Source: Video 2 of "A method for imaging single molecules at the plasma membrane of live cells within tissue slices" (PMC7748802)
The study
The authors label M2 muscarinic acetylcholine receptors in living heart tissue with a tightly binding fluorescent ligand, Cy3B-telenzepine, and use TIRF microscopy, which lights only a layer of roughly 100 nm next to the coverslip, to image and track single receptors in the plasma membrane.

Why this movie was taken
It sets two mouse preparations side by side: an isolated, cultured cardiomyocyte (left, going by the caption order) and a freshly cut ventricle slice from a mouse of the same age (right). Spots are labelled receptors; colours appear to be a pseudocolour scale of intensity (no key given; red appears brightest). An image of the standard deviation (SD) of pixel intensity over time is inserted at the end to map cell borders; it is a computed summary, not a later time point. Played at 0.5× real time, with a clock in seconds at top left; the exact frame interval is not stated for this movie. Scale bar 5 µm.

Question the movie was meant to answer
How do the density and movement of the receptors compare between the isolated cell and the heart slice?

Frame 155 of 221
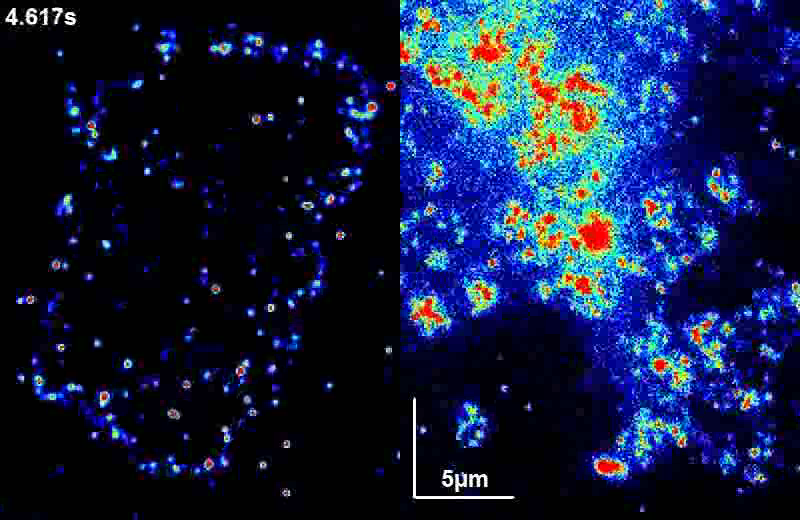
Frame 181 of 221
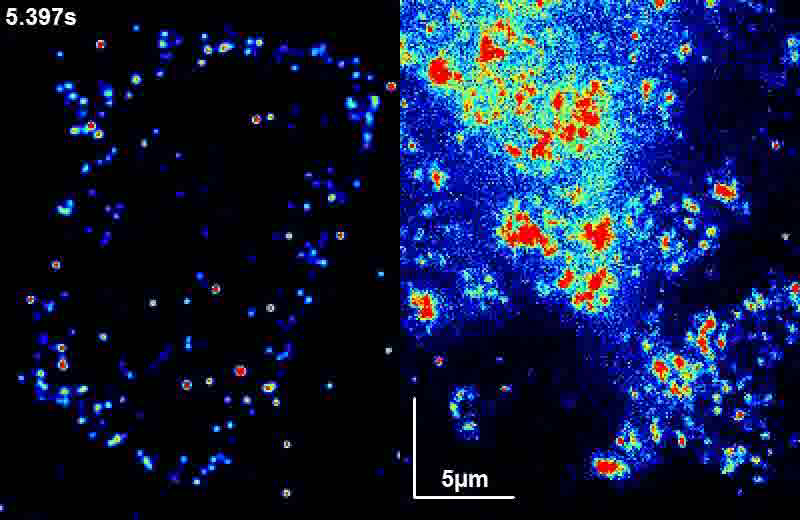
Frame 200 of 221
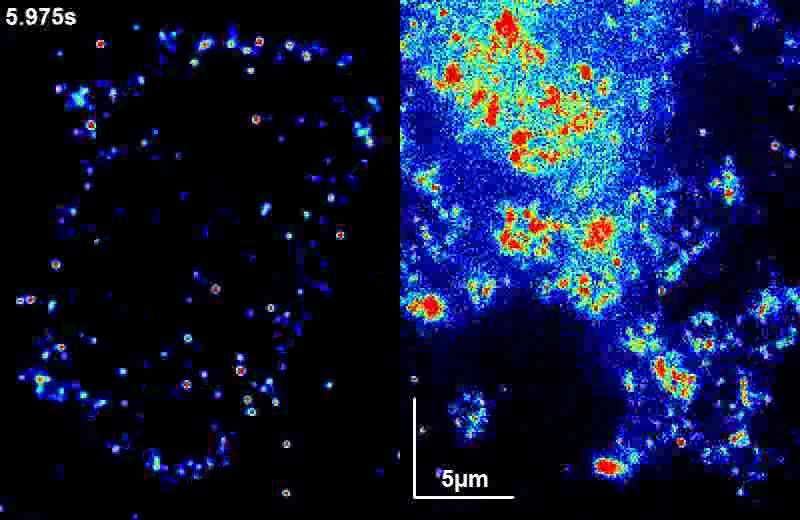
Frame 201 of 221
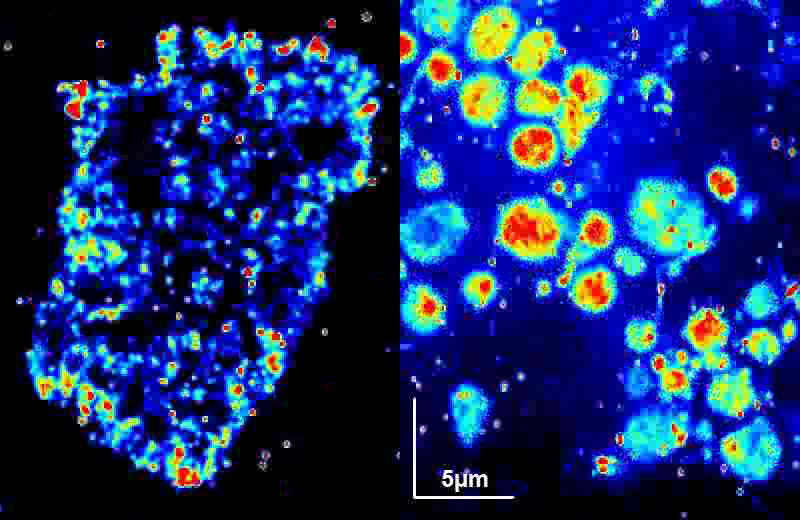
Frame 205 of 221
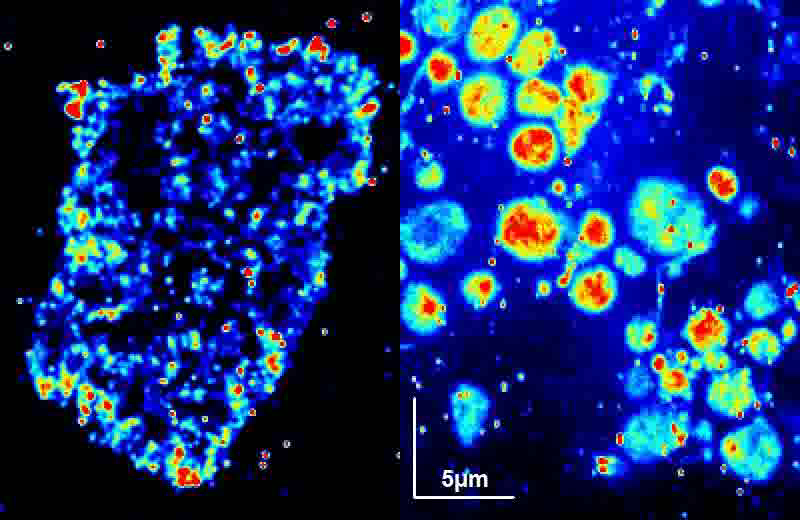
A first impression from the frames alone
Slice membrane meets the glass as many separate, rounded discs rather than as spread myocyte surface. Frames: the SD map resolves the slice into sharp-edged discs about 1–4 µm across, with dark gaps between them. In the timed frames the same places appear as patches of shifting spots. The isolated cell instead shows one broad footprint. Inference: a ventricular myocyte lying on the glass should give a long contact zone, so the discs may be caps of curved surfaces, blebs from cutting, small non-muscle cells, or nerve varicosities and processes. Geometry offers a test: the contact patch of a smooth sphere should fade gradually outward as membrane leaves the evanescent field, whereas a flattened, adhered disc should have a sharp edge and even intensity.

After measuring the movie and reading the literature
Heart slice touches the glass in discs
Where one heart slice meets the glass, labelled membrane appears as about thirty separate rounded patches around 2 µm wide; the authors already report such 'footprints', and what kind of membrane they belong to is not tested.

A heart slice pressed on glass does not show up under TIRF as a sheet. In the closing SD map of Video 2 the single mouse field breaks into 32 segmented patches. The 28 clear of the border have a median width of 2.2 µm (range 1.2-3.8); 17 of 28 are close to round, and 11 are irregular or merged. Mean and SD images from the timed frames alone show the same discs, and the two halves of the recording agree. Rounded patches recur in both other slice movies opened. The cultured cell beside the slice, and the HL-1 cell of Video 1, show broad footprints instead.

The first reader proposed a test: a free spherical cap fades outward, while a flattened contact has an even centre and a sharp edge. The answer is mixed but leans to flattened. A flat-topped model won in 13 of 13 discs, but also in 5 of 6 simulated sphere profiles, so that alone proves little. Edge width relative to radius separates better: 13 of 13 discs in the SD map, and 10 of 13 in the mean map, are sharper than any simulated sphere. Against this, fit ratios in the SD map overlap the spheres in 8 of 13, and two or three discs look cap-like in the mean map. Intensities come from clipped pseudocolour. The Methods do say the tissue was pressed onto the glass.

The paper already reports the finding. Its text describes smooth elliptical contact regions and small footprints, Fig 3D draws bulges entering the evanescent field, and the Fig 2C legend explains bright circles as membrane close to the coverslip. The same group described circular footprints in slices in 2013. Only the counts, sizes and edge widths here are additional.

Whose membrane it is has not been tested in any of the 32 discs. About thirty fit in a field smaller than one adult myocyte, judged from Fig 2B, so one disc per adult myocyte lying flat is unlikely; the mouse's age is not stated, and Fig 3B shows a larger disc. Several bulges per myocyte, or blebs at the damaged cut face, remain possible. Blebs would matter because membrane freed from its cytoskeleton can let molecules move faster. Spot patterns decorrelate faster in discs than in the cultured cell, but noise contributes and the published difference already predicts it. Disc fading fits either account, and the one nerve-disc junction I examined was ambiguous. I judge the discs real and already published, flattening more likely than not, and blebs untested.

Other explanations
1. Authors' reading: footprints of myocytes keeping native 3-D shape. For: expected geometry; same description in 2013; Fig 3B has a larger disc, roughly 6 µm by eye, nearer a small cell's contact. Against: about 30 discs in a field smaller than one adult myocyte. Intact myocyte membrane of any kind about 0.4.

2. Blebs or resealed membrane at the cut face. For: round outlines of varied size; cut-surface damage admitted; faster spot decorrelation in discs than in the cultured cell (lag 1: 0.53 v 0.76; lag 2: 0.27 v 0.55), though camera noise and haze also lower this and it may only repeat the published difference. Against: disc pattern stable over 6 s; authors chose well-preserved regions; a lipid rises about 20-fold in actin-depleted blebs against 4-fold here, although a receptor need not match a lipid. Fading does not decide: in 15 discs, signal above local surround ended at 0.59-1.35 of its start, against 0.12 in the cultured cell core and 0.40 at its rim; 3 of 15 rose above 1, which clipping and background subtraction can cause. About 0.3.

3. Nerve varicosities or non-muscle cells. For: thin processes beside discs in V4 and V5. Against: discs far exceed the roughly 100 nm fibres; authors report no exchange between nerve and myocyte. My check of one V5 junction found 2 candidate tracks: one stays on the tube, one enters the disc but where two spots overlap, so a mislink is likely. Cannot tell. About 0.15.

4. Receptor-rich patches on membrane at constant height. Against: rounded outlines and out-of-focus haze; not excluded without a membrane dye. About 0.05-0.1.

5. Display or projection artefact: rejected.

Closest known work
Nearest: PMC7748802 (source, opened) and PMC3605596 (2013, same group, opened in passages). The 2013 paper reports circular cell 'foot-prints' in embryonic and newborn mouse heart slices, with the same evanescent-field explanation and faster receptors than in cultured cells (about 0.6 against 0.17 µm²/s). What is left as new is only the disc sizes, count and edge widths in one field, plus the untested bleb question.
PMC4265843 (passages): a lipid diffuses about 20 times faster in actin-depleted blebbed membrane; different cell and molecule.
PMC6831538 (passages): a review stating that injured membrane can be sealed by forming and shedding a bud or bleb; no slices under TIRF in the passages.
PMC7754681 (commentary): not in the open collection.

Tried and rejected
A first colour-to-intensity table fitted poorly and was replaced by a hue-based one. 'Flat beats Gaussian' was dropped as a stand-alone test because it also holds for most simulated spheres; edge width relative to radius is used instead. Fading ratios do not separate cell from bleb. V5 junction tracking was inconclusive; its first script ran out of memory. Zebrafish patch 4 merges several structures and was left out.

